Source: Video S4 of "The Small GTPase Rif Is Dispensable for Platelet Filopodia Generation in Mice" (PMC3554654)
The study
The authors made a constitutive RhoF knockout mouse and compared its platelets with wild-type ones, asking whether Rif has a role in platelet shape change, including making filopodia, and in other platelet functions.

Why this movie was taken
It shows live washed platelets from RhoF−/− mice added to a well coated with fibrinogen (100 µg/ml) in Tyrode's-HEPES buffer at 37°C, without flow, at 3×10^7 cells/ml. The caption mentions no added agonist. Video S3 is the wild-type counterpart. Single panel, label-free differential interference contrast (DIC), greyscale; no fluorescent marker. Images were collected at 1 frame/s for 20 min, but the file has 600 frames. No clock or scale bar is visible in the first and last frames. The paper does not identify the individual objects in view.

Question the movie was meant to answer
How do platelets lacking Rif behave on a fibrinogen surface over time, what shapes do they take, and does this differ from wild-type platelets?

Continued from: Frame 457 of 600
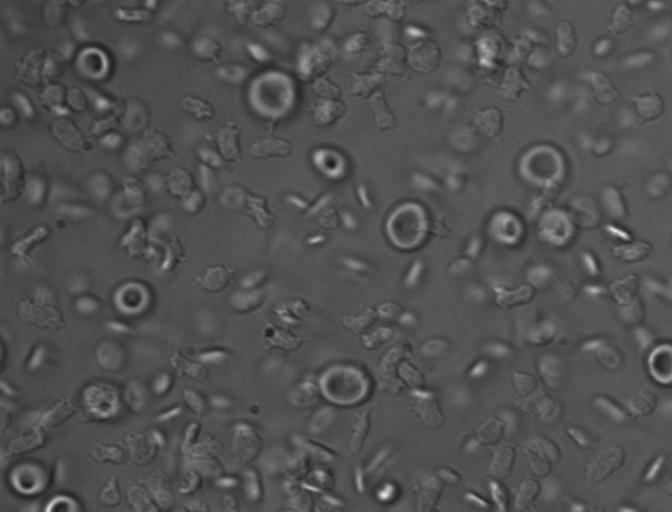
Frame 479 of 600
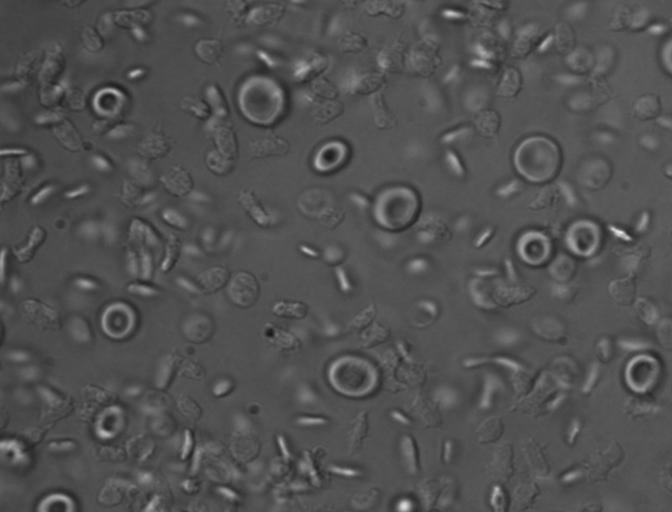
RhoF-null platelets keep remodelling mostly toward flatter, less pointed bodies, and each change takes only a few frames. The oval below the large upper red cell keeps its upright stalk until about frame 475, then loses it by 479 and is a blunt granular block. Counting from its start near 384, the stalk stood for about ninety frames before it disappeared within a few, so it was long-lived but not permanent. Right of centre, the long-attached waisted slab fills out by frame 461, losing its sharp corners, then tapers by 479. Arp2/3-driven sheets probably fill between points while actin bundles disassemble, without needing Rif, although slight focus changes weaken fine detail.

The trend is not uniform: the angular cell farther right rounds, becomes jagged around frame 472, then smooths again, suggesting protrusion and contraction remain balanced at its edge.

Left of centre, a granular disc settles beside an attached platelet by about frame 468 and stays round, so it may be captured but has not visibly spread. Broad, round lamellipodia remain absent.

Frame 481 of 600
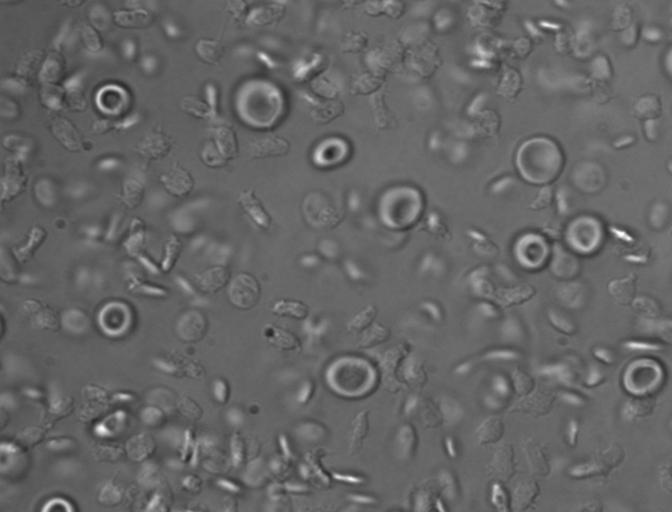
Firmly attached RhoF-null platelets keep their footprints over these two frames, while loosely held and free ones move around them, so this interval shows the difference in anchorage more than new spreading. The granular disc left of centre stays round beside its attached neighbour, which strengthens the case for capture without visible deformation. The oval below the large upper red cell remains a blunt block with no new stalk.

The tapered slab right of centre stays in place, but its margin looks more uneven by frame 481. Local actin remodelling could do this, although a neighbour overlapping one end and a brightness change make it uncertain. Beside the central red cell, a bright body now covers part of the ragged platelet, so its narrower look is probably overlap rather than contraction.

In the left-centre cluster, slim platelets rearrange within two frames, consistent with weak or absent bonds rather than firm aggregation. Two rods lower right remain nearly end to end, possibly adhering to each other.

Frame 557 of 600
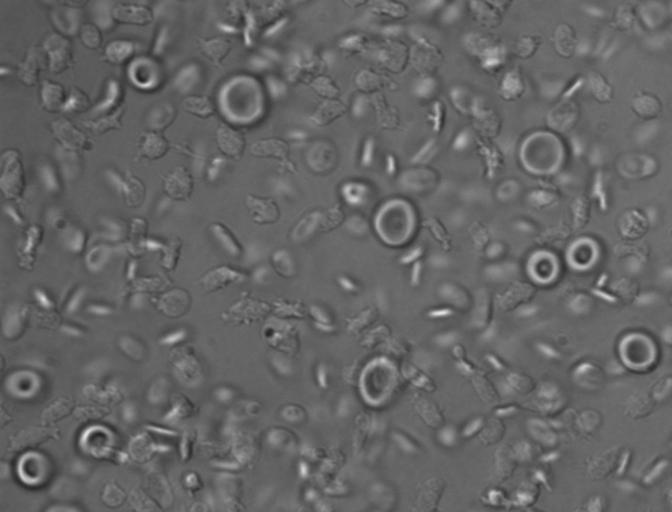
RhoF-null platelets are still activating and making thin projections late in the recording, so losing Rif has not exhausted their actin machinery. The granular disc left of centre stays round in one place through about frame 508, is angular with coarse points by 514–516, drawn out and pointed by 526, and a broad, serrated body by 557. After some forty frames of quiet contact it deformed within about eight, which suggests that αIIbβ3 signalling reached a threshold after capture.

The block below the large upper red cell makes short upward processes again around 485–512 and a curved tail by 512, kept at 557, so it has re-entered protrusion after losing its earlier stalk. In the upper left, below the smaller red cell, a spiny platelet sends out a process from about 506 that is long and fine by 525–538. Other formins or Cdc42 probably bundle this actin. The platelet beside the central red cell forks at 506, then ends as a slim, waisted body, while the slab right of centre goes from blunt to pointed to ragged and back to a granular block.

Lower right of centre, a platelet already drawn into a taper by 513 pulls out further into a bulb-ended stalk with a thin neck by 532–538. The outline is continuous from body to bulb, so it is probably one stretched cell, though a second tethered platelet cannot be excluded. Broad, round lamellipodia remain absent.

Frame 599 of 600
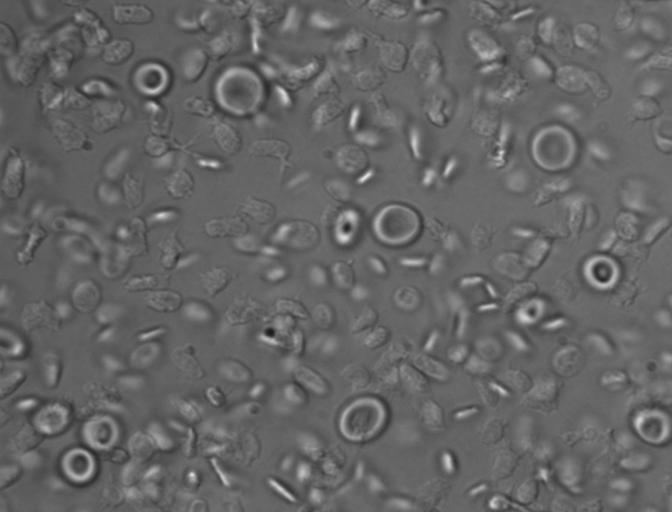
RhoF-null platelets end the recording still exchanging projections for smoother margins, so protrusion has not given way to stable, full spreading. In the upper left, below the smaller red cell, the attached platelet keeps its long, fine process through frames 571–592 and carries several thin, diverging processes by 599. These are among the best filopodium candidates here; the long one has now lasted some ninety frames, and other formins or Cdc42 probably bundle it. The block below the large upper red cell also ends with a longer, forked tail.

Other cells go the opposite way. The slab right of centre becomes ragged and pointed by frames 571–578, then smoother and narrower by 599, although a red cell lies against it and hides part of its edge. The small, faint disc beside the central red cell turns angular and star-like, then rounds again. The bulb-ended stalk persists to at least 596 and is then lost or hidden among bright neighbours.

Attachment, projection and partial flattening therefore all proceed without Rif. Broad, round lamellipodia never appear, but many platelets stay unspread without added agonist, so only the wild-type movie can show whether Rif loss matters.

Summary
Platelets settle through still buffer onto fibrinogen, where, from other work, αIIbβ3 binding can signal through Src kinases, Syk and PLCγ2 to reorganise actin. At frame 1 most RhoF-null platelets are rods or ovals without clear projections. By frame 11 three are held and changing shape, and by 35 a newcomer near the centre has fine spikes. Focus and brightness change abruptly around 43–51, but the held cells stay in place through it.

Fine spikes recur from 52, with fanned spikes by 70–73 and long processes by 91–103. A newcomer held from 113 is jagged by 122 and then thins into a slab. From about 166 to 229 many cells smooth, but smoothing and renewed projection coexist throughout. Late processes stand at 384–475, from 506 and from 512, while capture continues and the field becomes crowded.

Probably, other formins or Cdc42 bundle actin, Arp2/3-driven sheets fill between bundles, and contraction opposes both; the movie reports none of these molecules. All 600 frames differ, so if they span the 20 min recording each is about 2 s, though the file does not state this.

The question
The movie partly answers the question. RhoF-null platelets attach, become angular, spiky, star-like, waisted or serrated, and flatten partially. The best filopodium candidates are at frames 35, 64–86, 94–134, 384–475 and 506–599, so Rif does not appear essential for making them, although DIC cannot show their actin structure. Candidate routes are unsettled: Cdc42-null platelets formed filopodia on fibrinogen in one study (reviewed in PMC4357237) but not in another (PMC3138762). I never saw a broad, round lamellipodium, and many platelets remain unspread at 599, but no agonist is mentioned. The wild-type movie (Video S3) looks alike in kind: platelets accumulate over a similar course and become pointed, waisted and angular, one with a bulb-ended stalk, and red cells are present there too. One movie per genotype, with crowding and focus changes, cannot exclude a difference in rate or extent.

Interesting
1. Attached platelets switch repeatedly between pointed and smooth margins. The cell below the large upper red cell starts a stalk by 384, keeps it to about 475, is blunt by 479 and has a tail by 512. Another, low in the field, has a long process at 120–124, is round at 141 and spiky by 149. Weak or fluctuating integrin signalling could leave protrusion and contraction balanced. I am sure of the reversals, not the cause. Lifeact imaging with calcium dye, with and without thrombin or Arp2/3 inhibition, would test it.

2. The delay before deformation varies. One disc, settled by 468, stays round through 508 and is angular by 514–516, whereas others deform within several frames of capture. This could reflect a signalling threshold; the timing is clear for this cell, the cause is not. Single-cell timing with calcium imaging, with apyrase or Syk inhibition, would test it.

3. Platelets gather in lasting groups and near red cells, which could mean local ADP or thromboxane recruits neighbours. Confidence is low, since settling alone crowds the surface and some contacts break. Red-cell removal, apyrase, aspirin and comparison with random spacing would test it.

